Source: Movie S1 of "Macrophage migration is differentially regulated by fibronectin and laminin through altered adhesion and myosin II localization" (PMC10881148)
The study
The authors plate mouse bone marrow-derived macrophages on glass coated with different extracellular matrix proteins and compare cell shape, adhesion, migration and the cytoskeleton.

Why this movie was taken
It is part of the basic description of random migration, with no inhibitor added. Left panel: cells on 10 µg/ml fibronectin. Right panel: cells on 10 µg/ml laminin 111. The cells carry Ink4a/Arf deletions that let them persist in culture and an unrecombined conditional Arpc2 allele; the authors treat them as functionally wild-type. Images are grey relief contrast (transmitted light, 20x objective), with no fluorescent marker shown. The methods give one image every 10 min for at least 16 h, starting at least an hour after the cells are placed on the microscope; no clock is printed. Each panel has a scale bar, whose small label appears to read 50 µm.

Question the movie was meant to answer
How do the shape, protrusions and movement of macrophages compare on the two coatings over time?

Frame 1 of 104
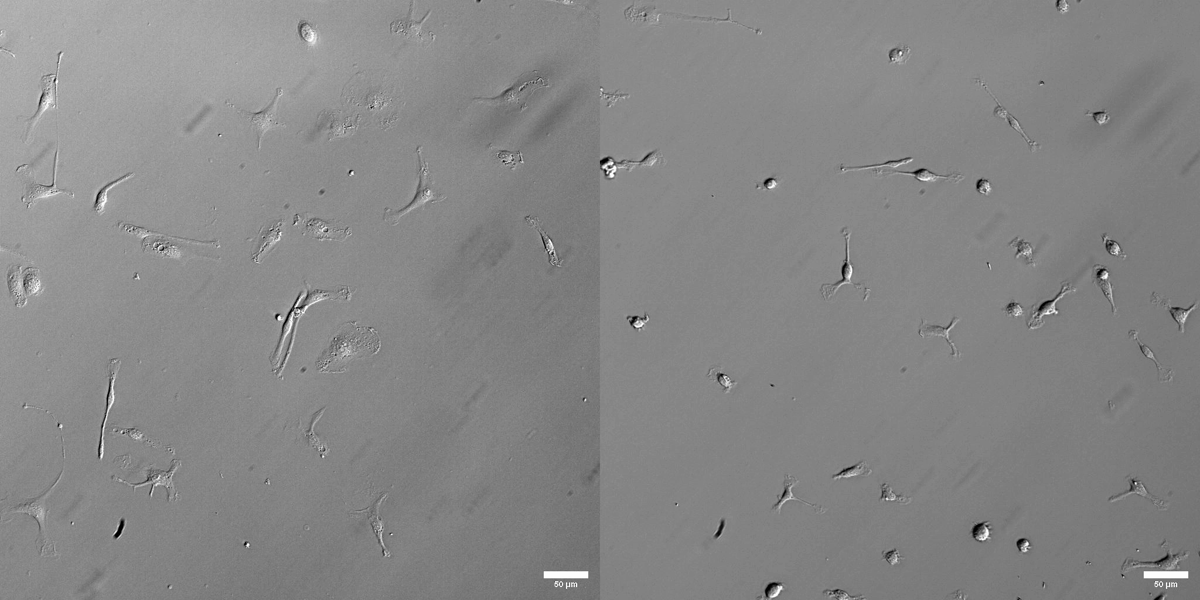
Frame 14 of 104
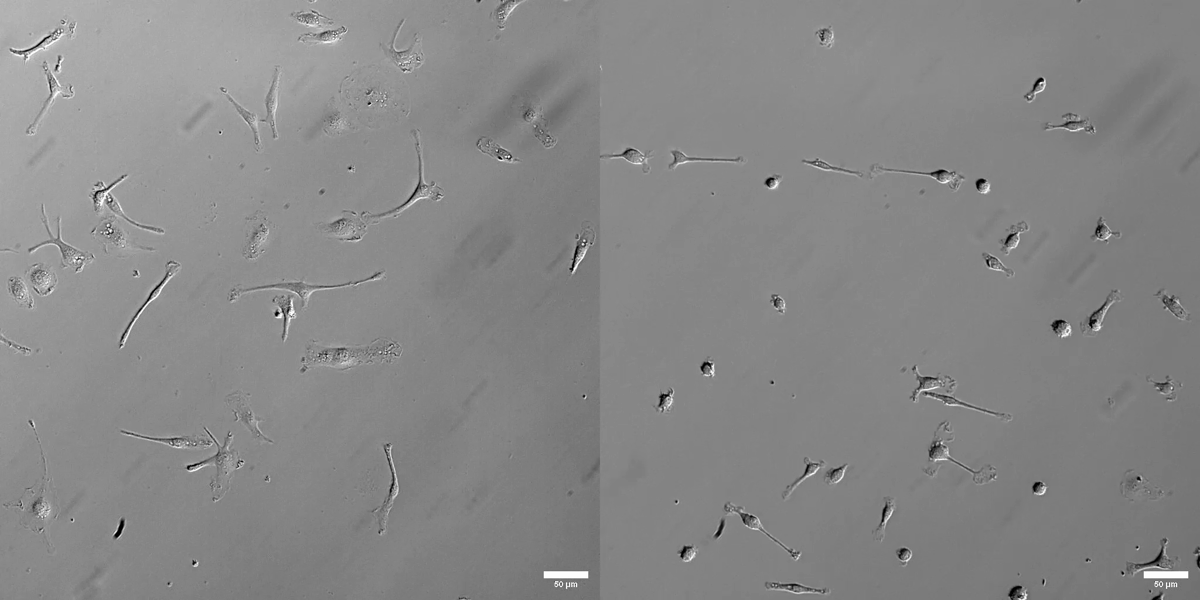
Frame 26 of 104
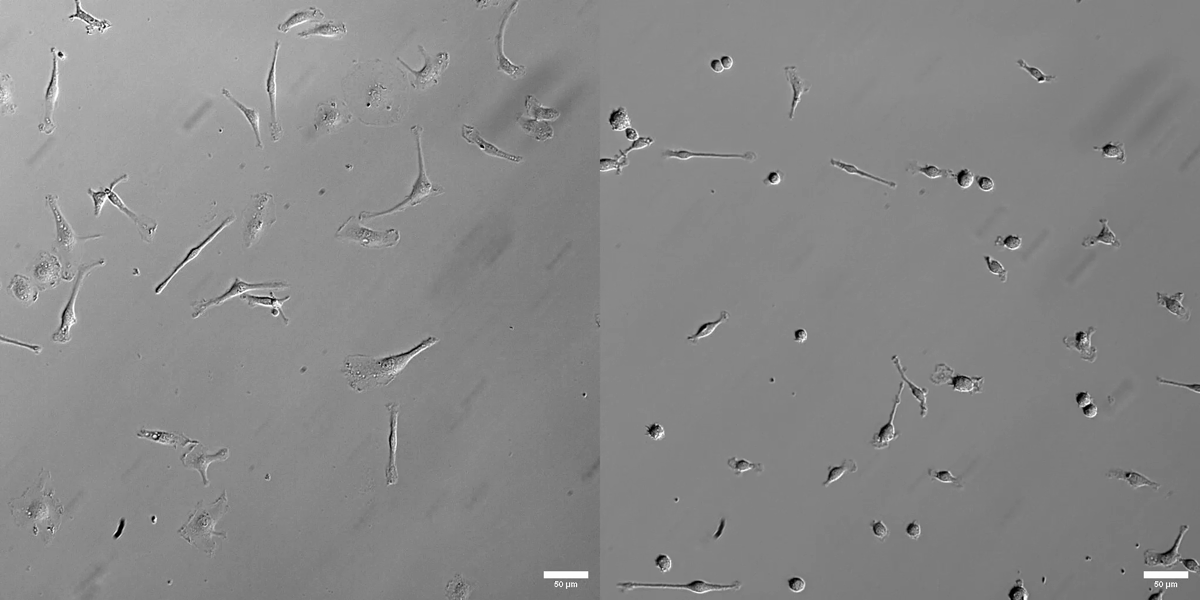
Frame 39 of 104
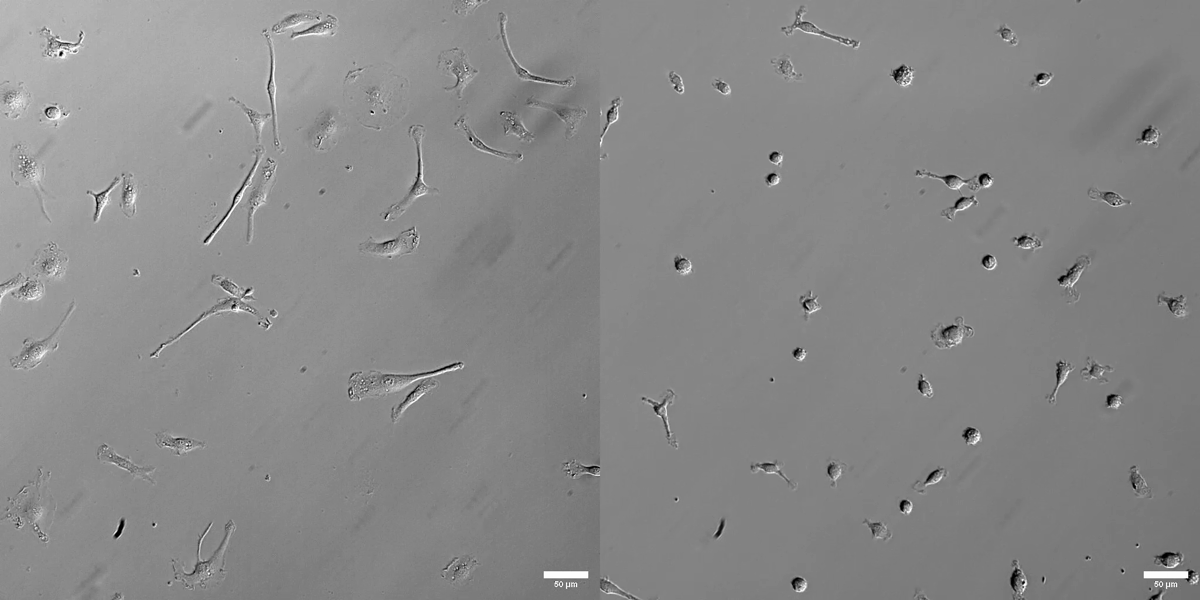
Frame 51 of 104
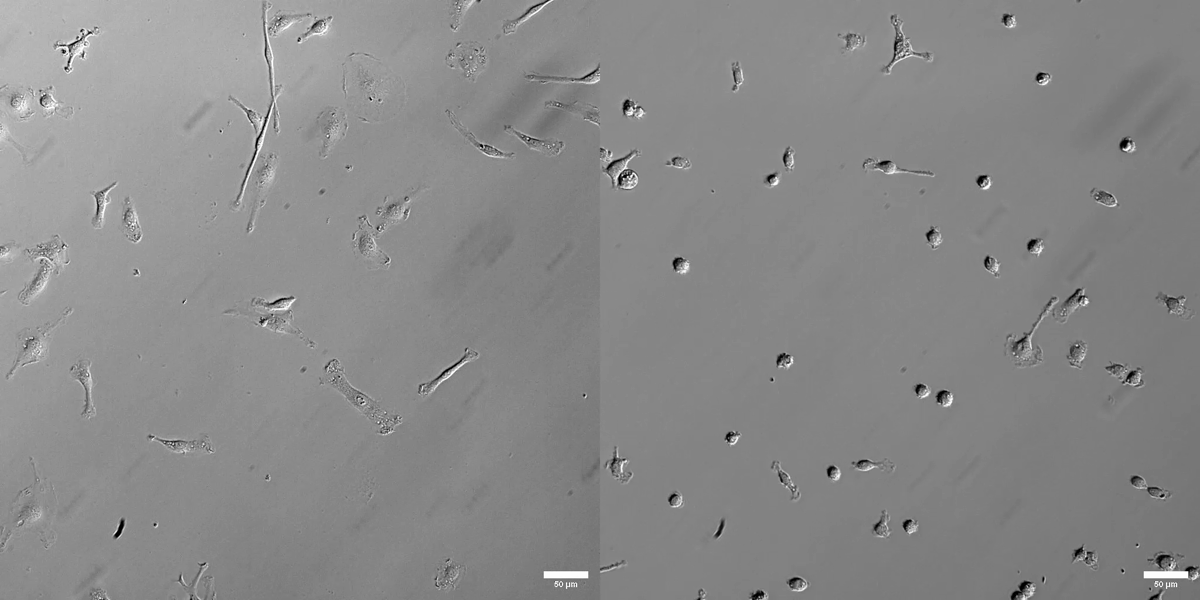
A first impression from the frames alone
Successive laminin macrophages elongate along the same invisible line for about 17 hours. Seen: at early times three or four cells lie end to end on one straight line (clearest in frames 9 to 15 and 24 to 27). Elongated cells occupy the same line at nearly the same angle in frames 59 to 74 and again in frames 80 to 104, while cells elsewhere on laminin keep changing axis. Known: macrophages and other crawling cells can follow scratches, ridges, fibres or strips of adhesive ligand. Inference: an unseen linear cue, such as a scratch, a drying edge in the coating, or matrix and membrane left by earlier cells, may stabilise an otherwise short-lived bipolar state. If so, axis instability on laminin is not a fixed property of the cells. The notes do not mention this alignment. A long-lived resident cell or tethering to the fixed round cells could explain part of it.

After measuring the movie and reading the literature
A few laminin macrophages share a straight line
In one field of one laminin-coated dish, three mouse macrophages lie stretched along the same straight line about a third of a millimetre long, which hints at, but does not prove, an unseen mark on the surface.

Macrophages on laminin usually ball up, shoot out a process in a new direction and ball up again. One strip of this field looks different. A map of pixel change shows a thin straight ridge from the left edge to a stationary round cell, tilted about 4 degrees. Elongated cells within 20 px of it are aligned in 85% of 105 detections, against 45% elsewhere.

Most of that comes from one large resident cell at the right end; without its zone, 26 of 41 detections are aligned. Still, three separate cells lie on the line together in frames 9-14 and 24-28. The left cell runs to and fro with a spread of 26 px along and 2 px across. A small dim cell, 140 px away, moves at frames 72-94 with 21 px along and 1.3 px across. Across/along ratios are 0.08 and 0.06, where the median mobile track has 0.38. The resident rounds up and extends again on the same axis several times. Shuffled tracks gave at most 6 or 8 track fragments on one line, against 13 observed, though fragments over-count cells.

Several results speak against the first reading. The two late arrivals I could follow did not align: one stayed roundish and one lay at 16-32 degrees. The dim cell was often off axis between frames 24 and 65. Long axes across the whole laminin field already favour a near-horizontal direction (order 0.49), which the fibronectin panel lacks. No clear equivalent appears in the five other movies. The movie holds 97 distinct frames, about 16 h.

What is seen is therefore three collinear cells, two with nearly one-dimensional tracks. The cause is untested. A fine scratch or rinsing streak is the simplest guess (coating method); nothing is visible there once cells are masked, but cells hide much of the line. A track laid by the cells, as in MDCK cells on printed lines, or a tethered resident plus chance, remain live. Cells already on the line in frame 1 lean towards a pre-existing cue without proving it.

The paper does not mention it in the parts read; five main figures were not opened. Guidance of cells by lines is well known, so this is at most a small new case. I did not measure whether balling is rarer on the line. Patterned laminin lines, and staining of the surface after filming, would decide it.

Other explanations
1) Self-made track left by cells; about 20%. For: to-and-fro motion of the left cell and re-use by the resident; known in MDCK cells on lines. Against: cells already sit on the line at frame 1, though earlier deposition before filming is possible. Deposits not stained.
2) One resident held by the round cell at x=385, plus chance; about 20%. For: the resident gives about 64 of 105 detections and often touches that cell. Against: the left and dim cells do not touch it and are still confined in the tracks measured.
3) Field-wide orientation bias with chance collinearity; about 10%. For: order 0.487 over the panel. Against: orientation-keeping null reaches 8 against 13, but fragments of the resident inflate the 13.
4) Optical or display artefact: rejected; fixed smudges run diagonally and drift is small.

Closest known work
Nearest opened: PMC8257581 (passages). MDCK cells on printed lines oscillate inside a domain marked by their own fibronectin/laminin footprint. Same: to-and-fro motion on a line, re-use of visited ground. Different: epithelial cells, imposed lines. Left as new: only that three unpatterned laminin macrophages in one field share a line.
PMC12264731 (passages): same laboratory's macrophages follow confinement and fibronectin gradients; discussion suggests first cells may alter matrix for followers. No linear cue on laminin in the passages returned.
Not opened, abstracts only: PMC2752192 (keratocytes follow fibronectin trails), PMC6481732 (printed fibronectin lines), PMC10709656 (fibroblast contact guidance).
Searches 27, 28, 32, 33, 34 and 39 showed no paper on incidental lines and laminin macrophages; guidance of cells by lines is well established.

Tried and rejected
Visible scratch in the cell-masked mean: none, weak test. Counts near edges and scale bar: rejected because clipping makes false horizontal shapes; borders removed. Line score as a stand-alone detector: not specific (17 in S5 F30L10). Step-direction order: 0.31 in band, 0.11 outside, confounded by rounded cells and the left-edge cluster. Further parallel lines near y about 470 and 590: not accepted; the first mixes axes (42% within 15 deg), the second is at the border. The parallel-band scan in a check was cut off and is not used, so resident-free comparison with parallel lines is missing. Whether balling is rarer on the line than off it was not measured.

